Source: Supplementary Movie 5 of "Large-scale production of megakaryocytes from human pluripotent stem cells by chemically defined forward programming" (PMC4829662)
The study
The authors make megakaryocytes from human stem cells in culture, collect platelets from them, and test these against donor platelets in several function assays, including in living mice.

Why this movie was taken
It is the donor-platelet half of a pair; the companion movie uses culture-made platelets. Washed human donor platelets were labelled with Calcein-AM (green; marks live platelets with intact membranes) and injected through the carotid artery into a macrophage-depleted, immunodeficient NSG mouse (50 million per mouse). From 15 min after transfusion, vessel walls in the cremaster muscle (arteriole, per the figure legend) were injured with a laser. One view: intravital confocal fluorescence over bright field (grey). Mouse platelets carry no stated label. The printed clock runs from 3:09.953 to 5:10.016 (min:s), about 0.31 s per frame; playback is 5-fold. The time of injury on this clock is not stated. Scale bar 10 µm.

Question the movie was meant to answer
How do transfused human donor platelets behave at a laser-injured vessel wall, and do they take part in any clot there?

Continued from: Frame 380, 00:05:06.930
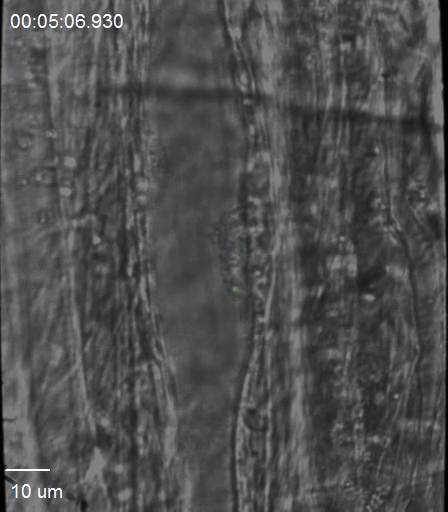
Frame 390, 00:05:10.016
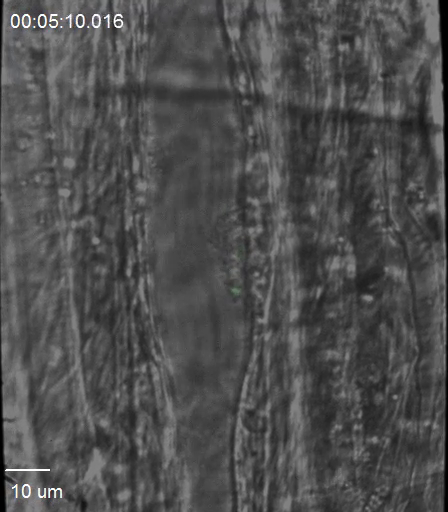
The aggregate has become a mostly unlabelled plug that holds its ground without closing the vessel. Its lumen edge firms from a ragged fringe into a sharper, blunt front while still reaching about 8 µm from the wall. This suggests that loosely attached cells, probably mouse platelets, were packed or sheared into a smoother front rather than that many were added, though the edge blurs again by the end.

Another donor platelet reaches the plug but is not seen to stay. At 5:09.4 a faint Calcein streak over 10 µm long angles away from the wall toward the upstream shoulder, as if blood were diverting the cell around the obstacle; by 5:10.0 it is gone.

The downstream donor platelet remains anchored about 18 s after arrest, moving no more than about half a micrometre, partly with the tissue. Its Calcein recovers by roughly a quarter from its low point but stays well below its level at arrest. Part of the dimming was therefore focus or tilt, and the rest may be bleaching or leakage. The older pair persists as a trace.

Live human donor platelets can therefore adhere here and join a growing mass, but as a minority; how many mouse platelets contribute cannot be measured.

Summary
Flowing blood delivers platelets to the arteriole wall, where damaged endothelium or exposed matrix can arrest them. In other work, ADP, thromboxane and thrombin then activate them, and αIIbβ3 links them through fibrinogen. Here a live, Calcein-positive human platelet slid briefly and arrested at about 3:23.2. The wall beside it changed locally from about then, and from about 3:43 unlabelled material, probably mouse platelets, built up in its lee. A second donor cell attached about 6 µm upstream at 3:50.4. Recruitment quickened after 4:00: one cell was held by 4:00.9, a second touched it by 4:04, and another lodged beyond them, in grainy material already present, by 4:10.8. Other donor cells rolled, skimmed over the mass or tethered for under a second, moving toward the narrow end, which gives the flow direction. The outermost cell slid away and its signal was lost at about 4:40, while the pair stayed anchored. A new donor cell lodged at the downstream end by 4:51.8 and remained. The mostly unlabelled mass reached about 8 µm from the wall by 4:57 and then held that size, without closing the vessel. The small patch on the opposite wall never clearly grew.

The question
The movie answers partly. Donor platelets circulate, arrest individually and hold against flow: the frame at 3:39.6 shows the first, and 3:59.3 shows the second bright beside the first's fading trace. They also take part in a wall-attached aggregate: the anchored pair lies within grainy material at 4:41.3, and at 5:10.0 a donor cell sits at the downstream end of a larger, mostly unlabelled mass. Others passed or touched briefly without staying. The movie does not show when or where the laser struck, though the locally changing wall suggests the injured stretch. It does not identify the unlabelled cells or measure activation. Without an uninjured control, it cannot prove that injury caused the adhesion, and alone it cannot compare donor with culture-made platelets.

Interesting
The first donor cell preceded visible unlabelled build-up by about 20 s, and that build-up preceded most donor recruitment. The donor cell may have seeded the deposit, or merely marked a wall already injured or coated with unseen mouse platelets. Confidence in the order is moderate, in seeding low. Label mouse platelets with anti-GPIbβ, and compare injuries with and without transfusion.

Calcein faded with time on the wall: the first platelet fell to about a fifth within 25 s, and later cells mostly faded over about 20–30 s whenever they arrived. Bleaching is simplest, with some focus change, but slow leakage from activated, procoagulant platelets is possible. The fading is fairly certain, its cause is not. Vary the laser exposure, and add annexin V and a second, membrane-bound dye.

The pair held while the outer cell slid away, yet a later donor cell stayed at nearly the same place beside a thicker unlabelled mass. This resembles the firm core and loose shell of other thrombi, with shelter from flow aiding retention. Confidence is low, from so few cells. Image P-selectin and fibrin, track many cells, and block P2Y12 or thrombin.

